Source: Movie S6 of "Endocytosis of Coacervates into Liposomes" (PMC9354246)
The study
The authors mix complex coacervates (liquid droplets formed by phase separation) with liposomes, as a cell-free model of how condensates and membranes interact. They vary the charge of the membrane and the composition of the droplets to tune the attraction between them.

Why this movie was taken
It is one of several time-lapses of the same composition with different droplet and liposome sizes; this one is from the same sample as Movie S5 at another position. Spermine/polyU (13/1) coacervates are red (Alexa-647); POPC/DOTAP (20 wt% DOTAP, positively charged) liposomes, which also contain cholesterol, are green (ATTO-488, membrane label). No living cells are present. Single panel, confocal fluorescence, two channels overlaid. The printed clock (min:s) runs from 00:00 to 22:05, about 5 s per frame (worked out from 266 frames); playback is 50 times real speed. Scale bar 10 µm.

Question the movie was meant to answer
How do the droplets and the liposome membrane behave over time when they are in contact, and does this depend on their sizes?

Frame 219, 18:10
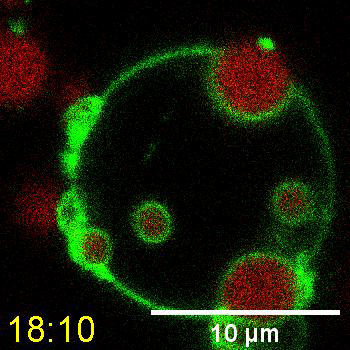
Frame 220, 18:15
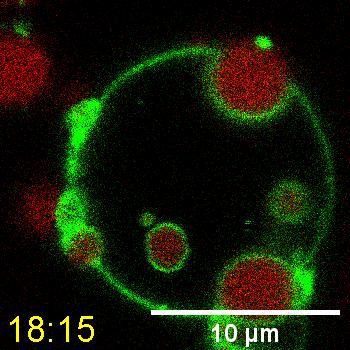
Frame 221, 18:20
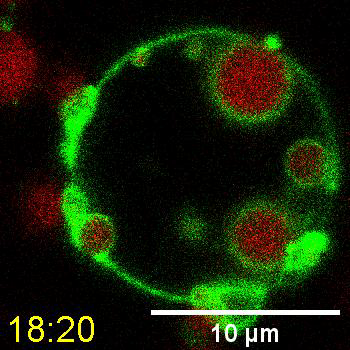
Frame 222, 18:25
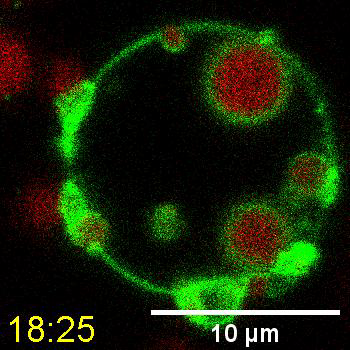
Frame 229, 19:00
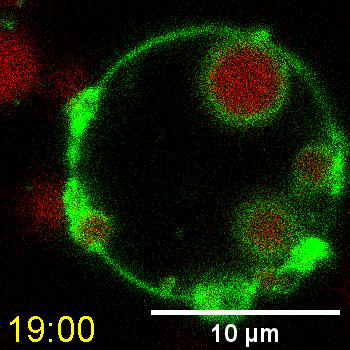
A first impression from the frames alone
The neighbour changes from a dim round vesicle to a small lipid-dense ring in the engulfment interval, then blurs into a band along the wall. Seen: to 18:15 the neighbour is a broad, weakly labelled vesicle touching the lower droplet. At 18:20–18:25 the same place holds a compact, much brighter ring or lens flattened on the wall. By 20:45 it is a diffuse band. The lower droplet leaves this seat in the same step. Inference: the neighbour may have lost area or volume (rupture, collapse, or fusion or hemifusion with the main liposome), which could both release the bridging droplet and give the main liposome lipid and slack. This would be a tug-of-war in which one liposome takes a shared droplet at the other's expense. The plainer alternative is that the neighbour rolled and is cut in another plane.

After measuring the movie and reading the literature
Neighbour vesicle's sudden change is probably a re-slice
In the one event filmed, a large liposome jumped and swallowed two droplets while a neighbouring vesicle seemed to become a small bright ring; the movements measured suggest mainly that the cluster was cut at a new place, and nothing positively shows that the neighbour burst or fused, though this cannot be ruled out.

This is one event in one movie, and the deciding tests, z-stacks and two lipid dyes, do not exist for it. Cause and mechanism are therefore untested.

A large liposome carries two half-wrapped coacervate droplets; the lower one also touches a second vesicle. The first reader saw that vesicle become a compact bright ring when the lower droplet went inside, and asked whether it had collapsed or fused.

The switch is seen. It is the movie's largest frame-to-frame change. In five seconds the lower droplet moves 3.0 µm, the neighbour's walls leave the bottom edge and a shallow ring appears on the liposome wall. Both large droplets appear ringed by membrane from then on.

The description needs trimming. The neighbour was never whole in the frame. Its junction wall was already nearly as bright as the ring, peak 216-231 against about 240, although its body was dimmer. A second dim outline beside the ring could equally be the old neighbour.

Geometry changed a lot. The liposome's centre jumped 1.1 µm with a 1% radius change, while the upper droplet kept its place and diameter. The lower droplet's section shrank, which for an unchanged sphere means 1.3-1.4 µm out of plane. Green rose well away from the neighbour. One other lipid body on the wall, far from the droplets in question, repeatedly flattens and recovers, so a lens or band alone does not show collapse. The later fading follows the lower droplet after detrending (0.71, against 0.05 for the upper), but falls to 0.49 without the first two frames, and other regions share some of it.

Some measurements go against me. The ring tapers faster and is shallower than the same offset predicts. An earlier jump at frame 173 produced no such redistribution of green. The far-left reference moved by up to 2.7 px, so a small global shift remains possible. The neighbour was not shown intact afterwards.

The tug-of-war is unsupported: the wall did not brighten and the radius barely grew, a weak test with one dye. In 0 of 3 other movies sampled did a neighbour change at engulfment; the one in Movie S4 stayed intact.

The paper prints this change in Figure S6b, discusses only the upper droplet and warns of focal-plane shifts. A review proposes condensate bridges that pull membranes together. I put re-slicing after a roll, of this neighbour or another body, at about 70%.

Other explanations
(A) The neighbour ruptured, collapsed or deflated as the shared droplet left: about 10%. For: smaller, shallower, brighter section in the same 5 s, more than the simple offset predicts. Against: never seen whole; its junction was already bright; the ring still has a darker centre at 221 (88 against a ring mean of 123), though at 222 the sampled centre was not darker (161 against 100; the fixed box may have hit the rim).
(B) Fusion or hemifusion giving lipid to the main liposome: about 4%. For: two droplets finish wrapping in one step, which needs slack; radius +1%. Against: no brighter wall (top 1346 to 1271, lower left 1459 to 1218). With a single shared dye equal density would not brighten it, so the test is weak.
(C) Another lipid body swung into view: about 20%, counted inside the favoured 70%.
(D) Splice, time gap, stage or focus jump: about 3%. The clock steps by 5 s; far-left droplet peak 131, 134, 129 and registration within 3 px. Against my reading here: that reference moved by 2.7 and 2.5 px, more than the control interval (0.7, 0.1 px), and its area above threshold fell (2925, 2536, 1948 px), so a small global shift is not excluded.
(E) Display: saturation 1.4 to 1.9% of pixels; scale bar and label hide part of the neighbour. It adds to the dim impression but cannot make the step.
About 13% undecided.

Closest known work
Nearest: PMC9354246 (source, opened): prints this event in Figure S6b and warns of focal-plane shifts, but does not discuss the neighbour. Nearest idea: PMC9965763 (review, opened by passages): after fusion of droplets on two membranes, a condensate bridge would exert capillary forces pulling the membranes together and could lead to their fusion; proposed, and not a contest for one droplet. PMC11187966 (opened by passages): complete engulfment depends on vesicle excess area and relative size and is fast once area is supplied; here the area comes from photolipids, not a neighbour. Abstract openings only: PMC9899248 (simulated engulfment pathways in nanovesicles), PMC12636076 (vesicles engulfing vesicles by depletion adhesion). Left as new: nothing demonstrated; only the untested idea that one liposome takes a shared droplet at another's cost.

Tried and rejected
Lipid gain by the main liposome: no brightening, but blind to equal dye density. Lipid budget of the neighbour: impossible, cut off by the frame. Edge-width focus test: failed once, erratic for single frames; even so the upper droplet's averaged 75-25 edge widened slightly, 0.48 to 0.64 µm, a hint of mild defocus against 'no focus change'. Registration of left blobs and top arc: unreliable on a curved wall. Ring by threshold: 10.5, 9.0, 7.9 µm² at 221, 222, 228, but the masks join neighbours. Brightness correlation: detrending kept the link with the lower droplet and removed it for the upper, yet the link weakens to 0.49 without the first two frames, and detrended top wall (0.50) and clump (0.45) also correlate, so part of the fading is shared. Frame 172-173 jump: centre y 172 to 179 and the neighbour contact slid (left wall about x 190 to 210) without engulfment; total green changed by only -41k against +796k at 221, so jumps alone do not always re-section this much.

